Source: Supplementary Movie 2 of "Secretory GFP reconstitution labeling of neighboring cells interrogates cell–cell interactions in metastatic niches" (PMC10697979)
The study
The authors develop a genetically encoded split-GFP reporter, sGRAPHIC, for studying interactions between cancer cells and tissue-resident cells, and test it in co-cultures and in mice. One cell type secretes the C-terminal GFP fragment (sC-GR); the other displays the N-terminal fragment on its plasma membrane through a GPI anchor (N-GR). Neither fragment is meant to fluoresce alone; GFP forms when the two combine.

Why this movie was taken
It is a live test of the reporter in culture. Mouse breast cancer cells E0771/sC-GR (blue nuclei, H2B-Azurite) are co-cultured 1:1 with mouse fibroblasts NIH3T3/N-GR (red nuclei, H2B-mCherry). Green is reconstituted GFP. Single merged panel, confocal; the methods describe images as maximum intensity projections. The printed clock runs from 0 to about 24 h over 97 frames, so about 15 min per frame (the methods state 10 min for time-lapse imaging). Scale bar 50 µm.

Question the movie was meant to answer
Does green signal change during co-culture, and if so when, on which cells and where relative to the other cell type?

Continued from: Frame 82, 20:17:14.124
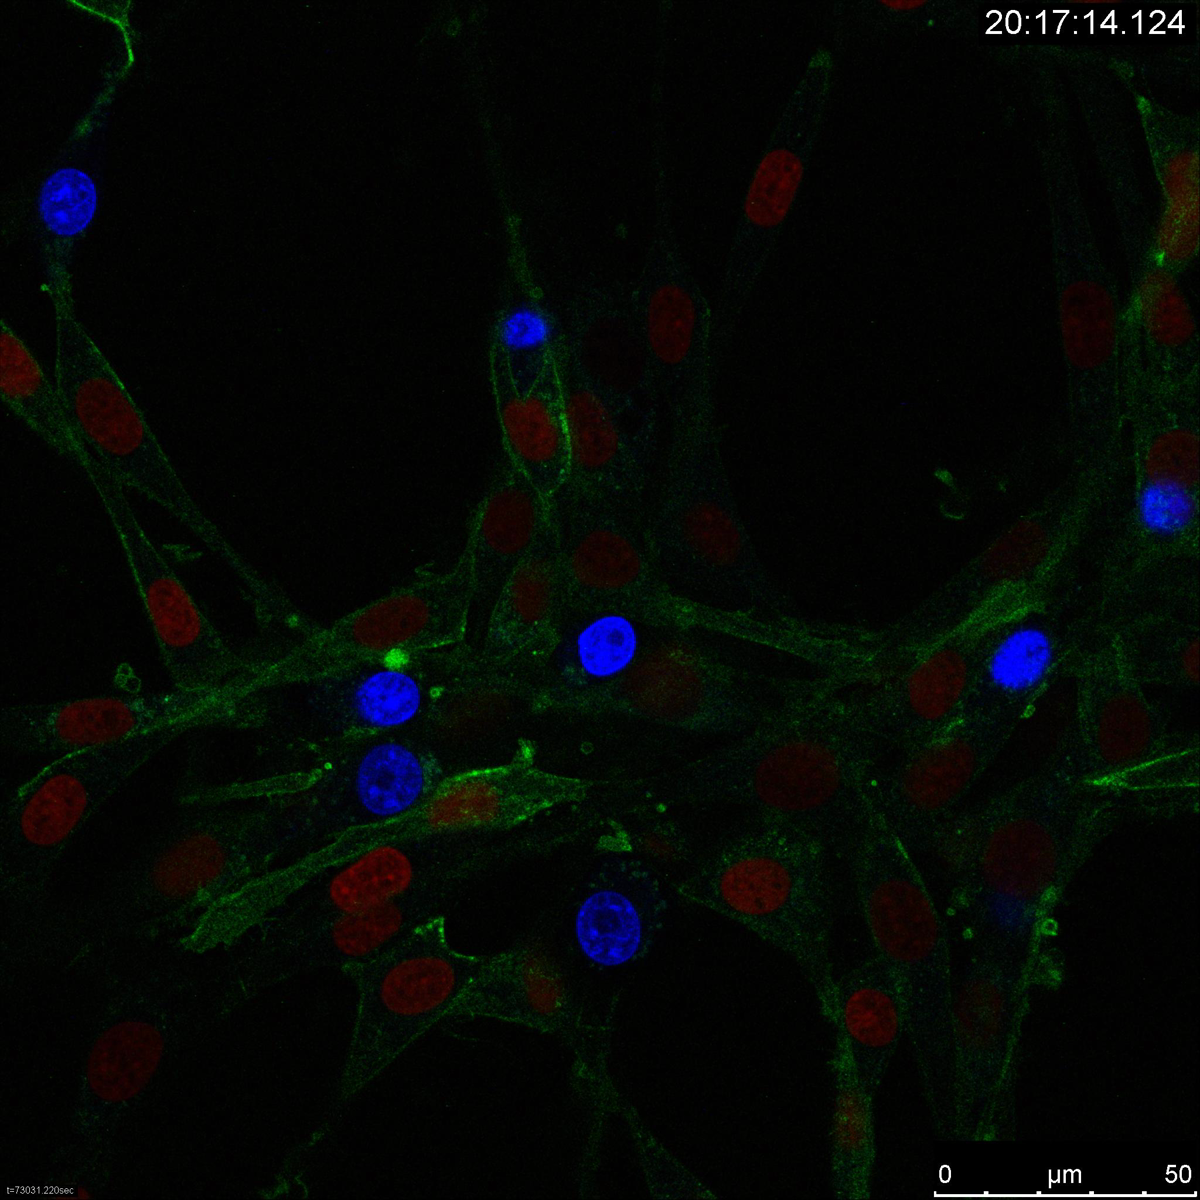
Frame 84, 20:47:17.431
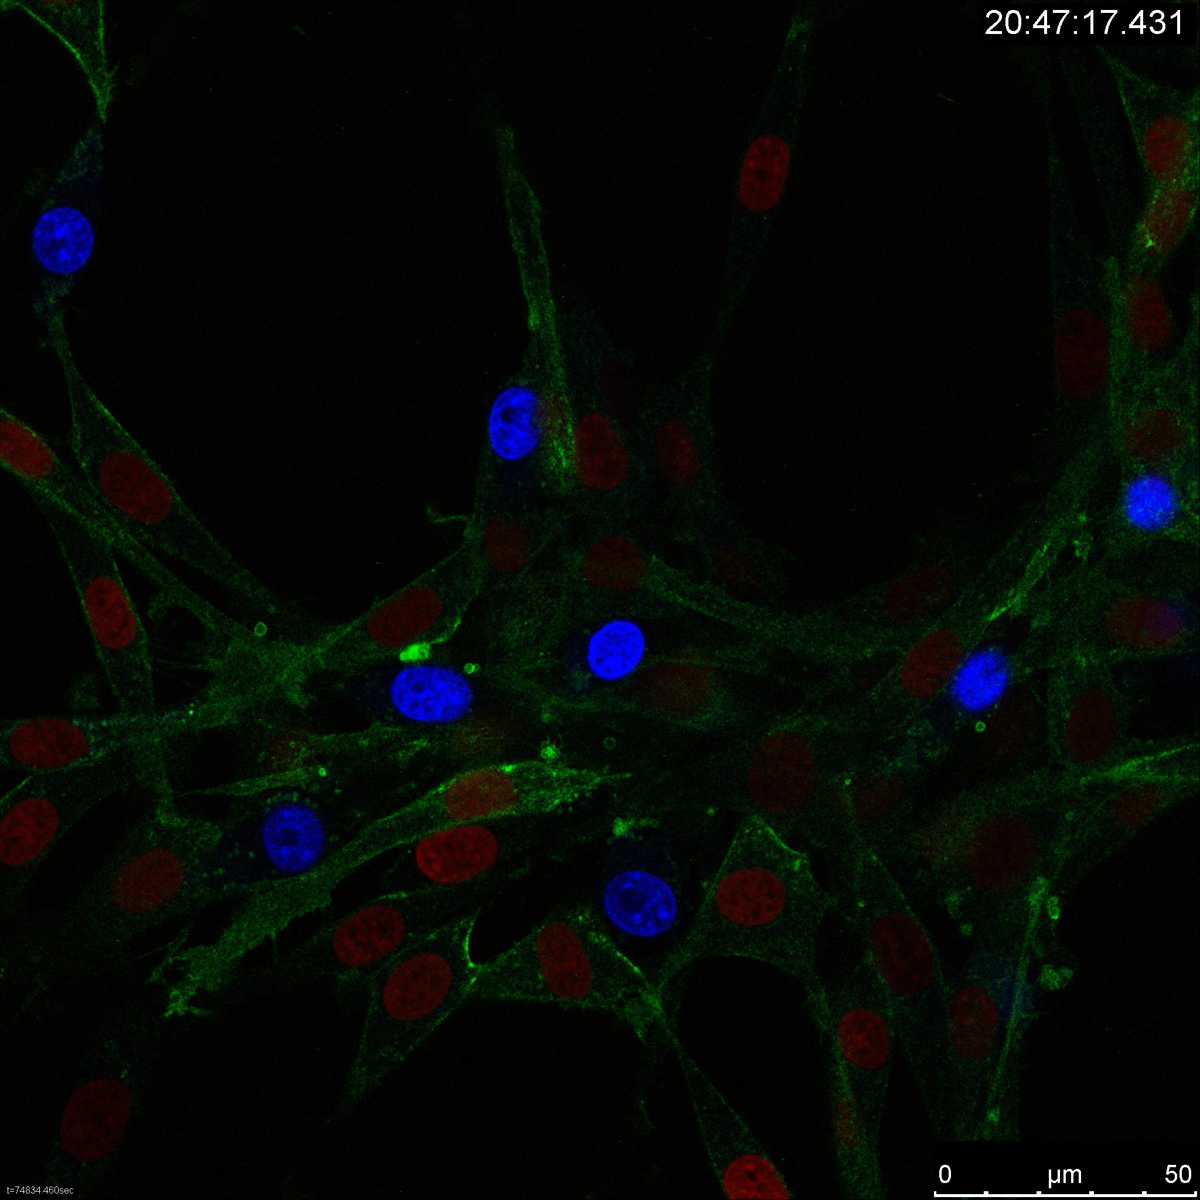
The cancer cells slide along fibroblasts that already carry reconstituted GFP, so contact again rearranges the label faster than capture could add to it. The cancer cell in the forked fibroblast keeps moving, about 18 µm farther toward the cluster, and its nucleus regains a full profile, making tilt, squeezing or a focus change likelier than damage. The labelled arms give way to a single broad strip alongside it.

In the centre the paired cancer cells part, from about 16 to 38 µm; the lower carries its puncta along and both stay rimless. The GFP clump moves less than the upper cancer cell and sits near a labelled fibroblast strand, so my earlier leaning toward uptake weakens; adhering fibroblast membrane fits better.

Beneath the cluster, a second GFP clump sits at the leading margin of another cancer cell, and a fibroblast beside it gains GFP outline and grains as its H2B-mCherry nucleus sharpens, suggesting a move into focus. Its neighbour's rim brightens by 20:32, probably from ruffling. On the left, labelled fibroblasts spread into a broader, spiky-edged sheet.

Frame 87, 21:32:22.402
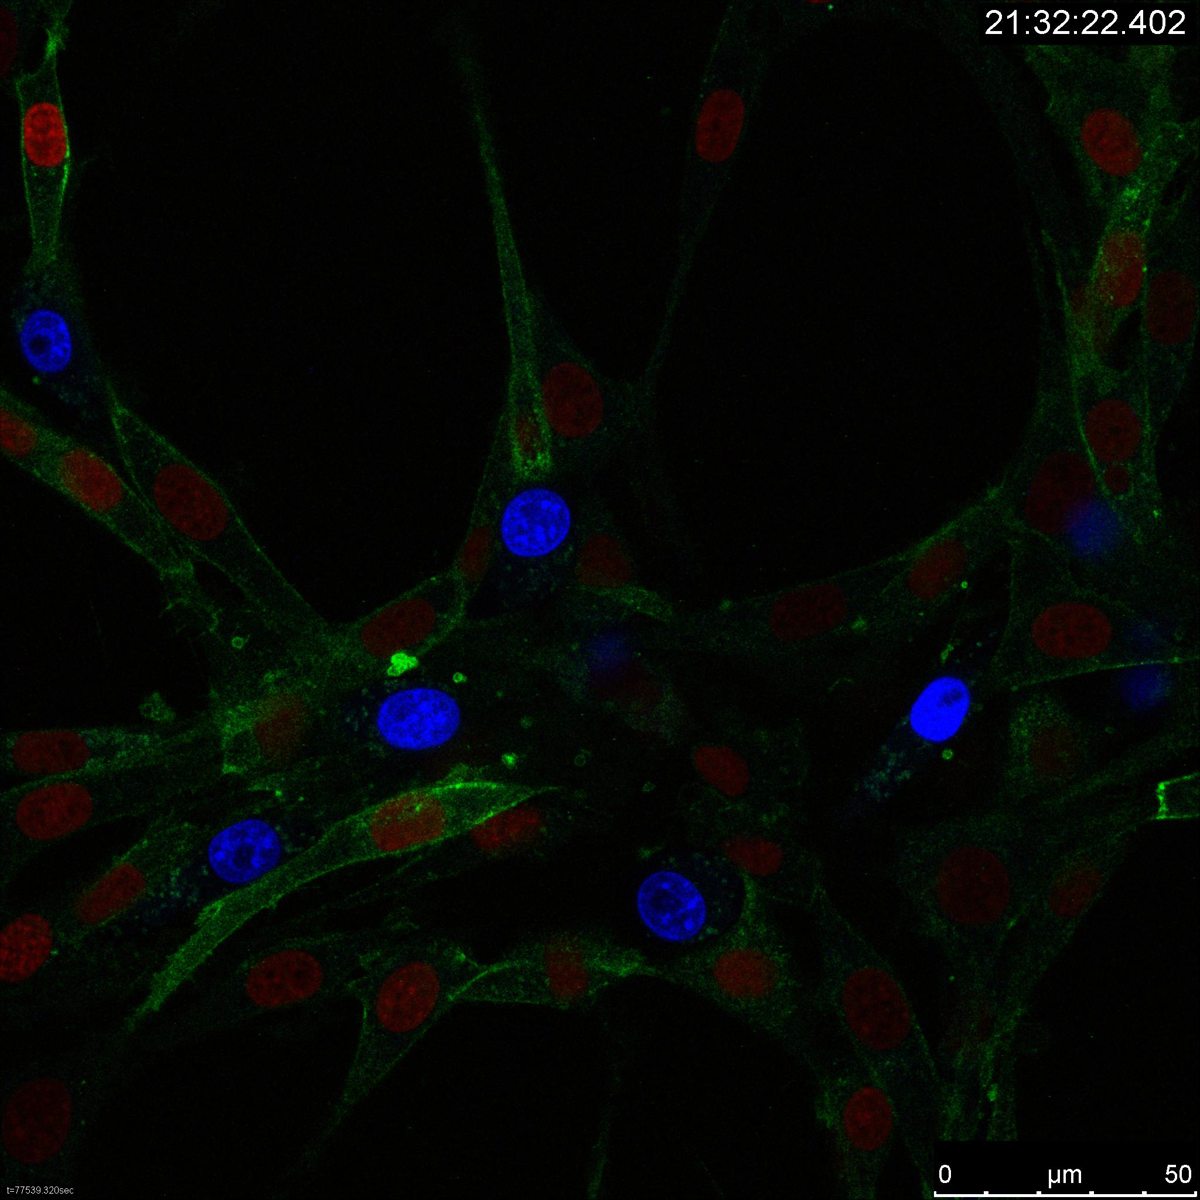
A fibroblast in the central cluster divides, halving a weak GFP label without intensifying it. Its H2B-mCherry chromatin coarsens by 21:02 and is condensed and ragged by 21:17; at 21:32 two compact nuclei lie about 17 µm apart. Only faint GFP haze and outline surround them, though cancer cells lie within about 30 µm, again showing uneven labelling among neighbours.

One central cancer cell barely moves laterally, but its nucleus shrinks, then blurs and dims, probably because it slips above or below the fibroblasts; no fragmentation suggests death. The cancer cell beside the upper labelled strip crawls about 20 µm further into the cluster, while the fibroblast behind it stretches into a tapered process. At upper left, a GFP-outlined fibroblast enters view and follows a cancer cell that shifts about 20 µm. Since it arrives labelled, this contact did not create its rim.

The flat central fibroblast smooths its crumpled edge, again redistributing label. The GFP clump lags the departing cancer nucleus and stays by the fibroblast, further favouring adhering membrane over uptake.

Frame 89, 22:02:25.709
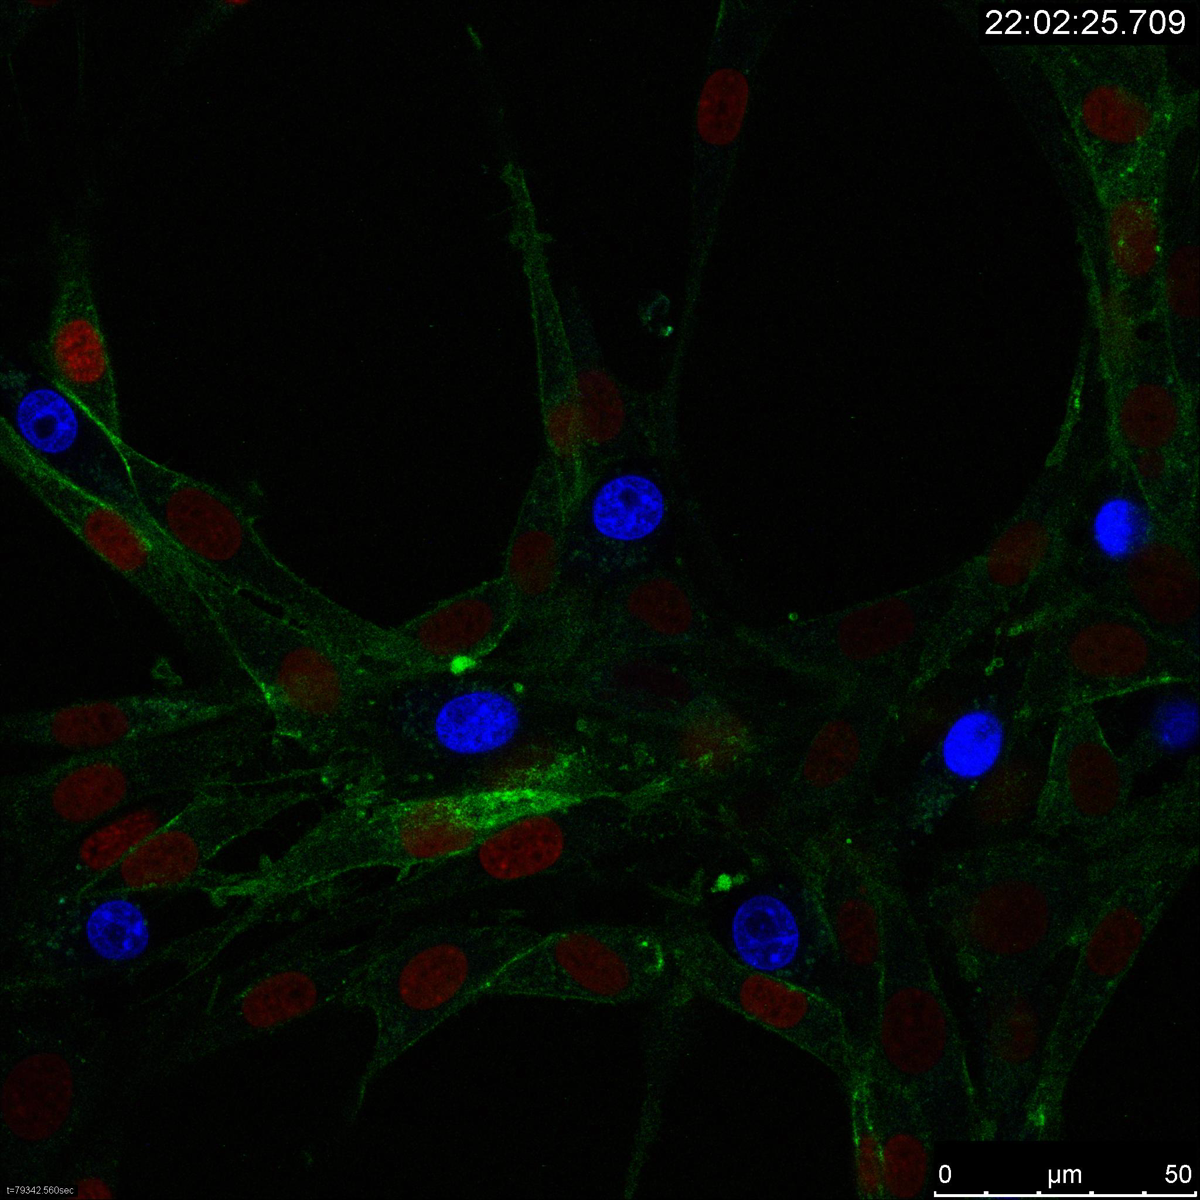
The labelled fibroblasts keep recoiling and re-spreading, and their reconstituted GFP moves with their membrane. The strongly labelled central fibroblast gathers its smooth strip into a dense patch over its nucleus by 22:02, leaving ragged threads at its tail, while the nearest cancer cell leaves by about 29 µm. Retraction and folding, perhaps with uptake, explain this better than capture from a departing source.

At upper left, the labelled fibroblast lurches about 29 µm toward the cancer cell by 21:47, its rear curled, consistent with tail release, then slows beside it.

The recent division is supported: its two nuclei enlarge and separate from about 17 to 34 µm, their surroundings still weakly labelled.

The second GFP clump, at the lower cancer cell's margin since before 21:00, brightens again by 21:47 and travels about 15 µm with that cell. It was there all along, so refocusing explains the brightening better than new capture; it is probably fibroblast membrane stuck to the moving cancer cell. The older clump moves with both its cancer cell and the adjacent fibroblast, so its owner remains uncertain.

The blurred central cancer nucleus vanishes without fragments, while another on the right sharpens, consistent with cells changing depth.

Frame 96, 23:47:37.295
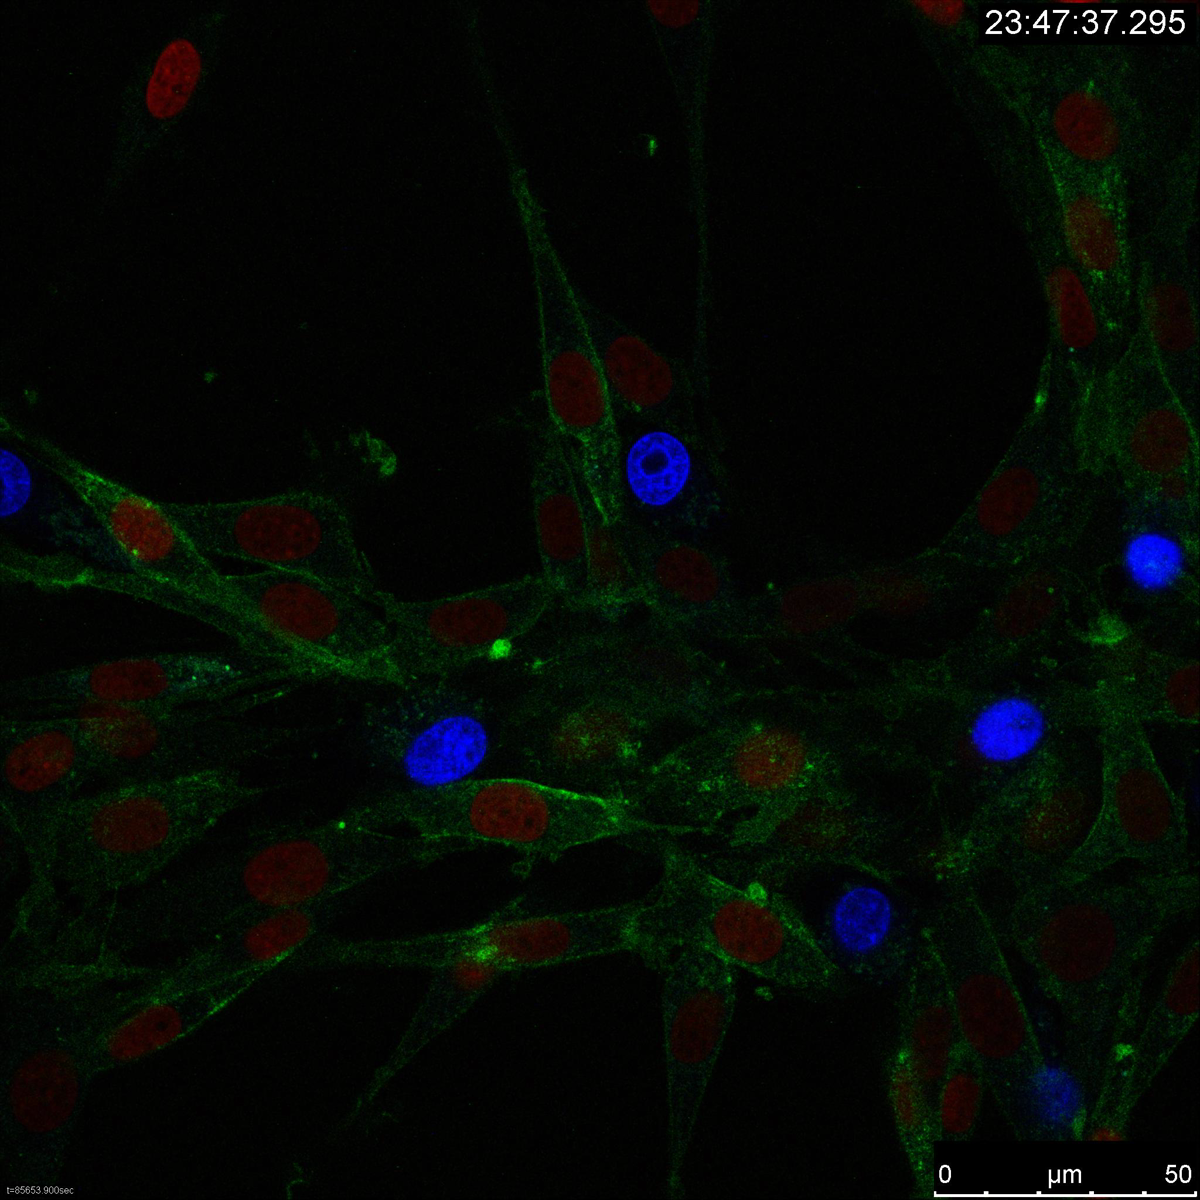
Both bright GFP clumps now part from their cancer cells. The lower cancer cell crawls about 18 µm on while its clump, which had travelled with it, stops beside the adjacent fibroblast and stays there; the upper clump separates from its cancer cell, roughly 11 to 22 µm. Loosely stuck fibroblast membrane fits this better than uptake, and the lower clump shows that a moving cancer cell can drag such label before dropping it.

The strongly labelled central fibroblast opens its dense patch into a smooth rim and thin folds by 23:47, so much of that patch was folded membrane. Its neighbour's perinuclear grains brighten by 22:32 as its H2B-mCherry sharpens, suggesting a focus change around internalised label.

At upper left, the labelled fibroblast surges about 18 µm between 22:32 and 23:02, narrows, then joins the bundle, as expected after tail release. An isolated fibroblast arriving later, over 80 µm from any visible cancer cell, is almost GFP-free. After nearly 24 h, the reporter still marks fibroblasts that share the cancer cells' neighbourhood, unevenly, and the cancer cells remain rimless.

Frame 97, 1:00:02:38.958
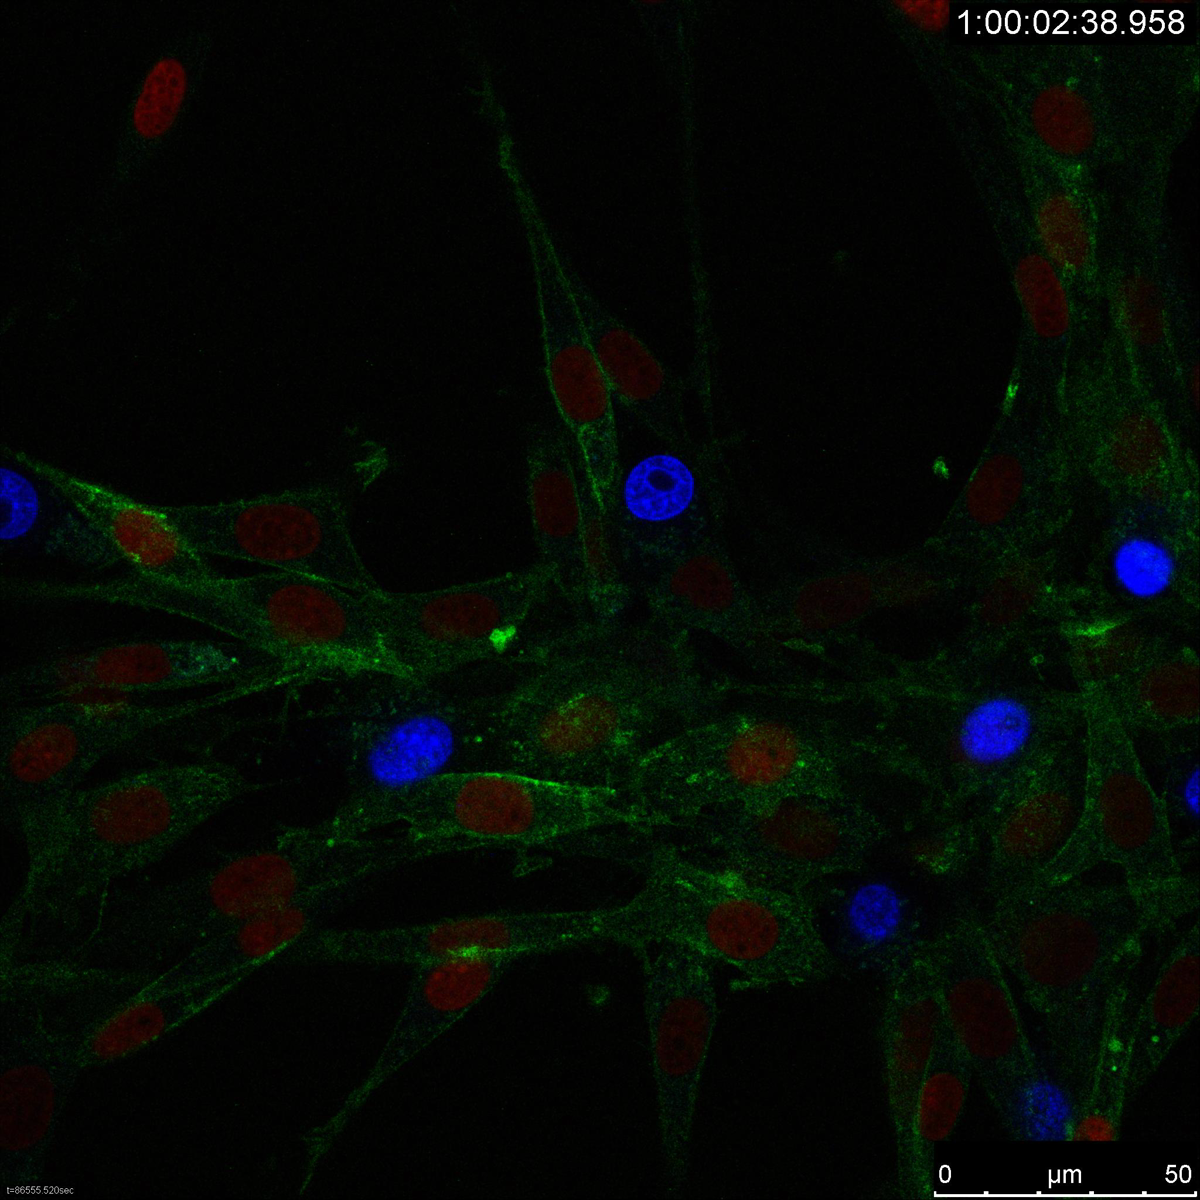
The fibroblasts change little in the last quarter hour, mainly shifting GFP they already hold. The left-hand cancer cell crawls about 7 µm further off with its puncta while the upper clump stays near its fibroblast, now lobed. The lower clump spreads into a diffuse patch on its fibroblast, consistent with fibroblast membrane. Perinuclear grains brighten in a central fibroblast as its H2B-mCherry nucleus sharpens, most simply a focus change. Fibroblasts along the arched edge creep up to about 6 µm toward open space. The isolated fibroblast stays almost GFP-free.

Over 24 h, GFP appeared on fibroblasts near cancer cells within the first hour or so, spread over their membranes, probably entered perinuclear vesicles, and outlasted contact. Label also reached more cells: about two thirds of fibroblasts were near-dark at the start, over a third at 10 to 12 h and under a tenth at the end, through slow capture, labelled arrivals, crowding or some mixture. This supports local capture of sC-GR by N-GR, recording accumulated exposure rather than current touch. Without fibroblasts cultured alone, the movie cannot exclude background or varying N-GR levels.

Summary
E0771 cancer cells secrete sC-GR, and NIH3T3 fibroblasts hold N-GR on their plasma membrane, so GFP should form where fibroblasts capture the secreted fragment. At clock zero there were only weak, mostly autofluorescent puncta and a faint haze. Haze spread over fibroblasts near cancer cells by about 30 to 60 min, became membrane outlines by 1.5 to 2 h and strengthened until about 6 h, while fibroblasts over 100 µm away stayed almost dark. From about 5 h, grains around nuclei suggested internalisation. Fibroblasts kept the label through division (4 to 7 h) and after cancer cells left. Between 8:15 and 11:31, two newly divided cancer cells moved beside a nearly dark fibroblast, which gained GFP mainly on the side facing them. From about 12 h, rapid changes in single cells were mostly migration, folding and respreading of existing label, but label also spread: near-dark fibroblasts fell from about two thirds at the start to over a third by 10 to 12 h and under a tenth by 24 h. Cancer cells never gained a clear GFP rim; their puncta, also visible in the Azurite channel, were probably autofluorescence.

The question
Yes, GFP changes. It appears within about the first hour, strengthens near cancer cells until about 6 h, reaches more fibroblasts through the day and persists to 24 h. It lies on fibroblast membranes, and probably in perinuclear vesicles, of fibroblasts near cancer cells. The 0:00 frame shows the low start; 11:31 shows outlined fibroblasts around cancer cells, the contact-side label and faint distant fibroblasts; 24:02 shows uneven labelling and an isolated, almost GFP-free fibroblast. The companion movie with MC-38 cancer cells shows the same order: dark fibroblasts, faint label by about 3 h, then rising signal on fibroblasts to 17 h.

The movie answers when and on which cells clearly, but where only partly. Nearness favours labelling, yet some neighbours stay faint and labelled fibroblasts wander. Late spread may mix new capture, labelled arrivals and crowding. The movie cannot separate touch from short-range diffusion, or exclude background, without fibroblasts cultured alone and visible cancer-cell membranes.

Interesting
Fibroblasts equally close to cancer cells label very differently, as at 11:31, where one beside the daughters is bright and its neighbour faint. I am confident of the difference but not its cause: N-GR level, exposure history or cell depth. Tagging N-GR with a second fluorophore and adding purified sC-GR would separate these.

GFP probably enters fibroblasts and gathers near their nuclei, so the reporter may record exposure partly in endosomes. My confidence is moderate, because folded membrane and focus changes mimic it. Quenching surface GFP with acid or a non-permeant quencher, endosome markers and endocytosis inhibitors would test this.

Labelled membrane fragments lie in cell-free space at 11:31 and 15:46, and clumps sit at cancer-cell margins, as at 20:17. One clump travelled about 20 µm with a cancer cell between 20:47 and 22:02 before staying behind beside a fibroblast. Fibroblasts probably shed such pieces while retracting, and cancer cells can drag them, so debris could be mistaken for contact labelling. I am fairly sure the free fragments are detached, less sure of their origin. Tracking fibroblasts with a separate membrane marker, and adding unlabelled recipient cells, would show release and transfer.

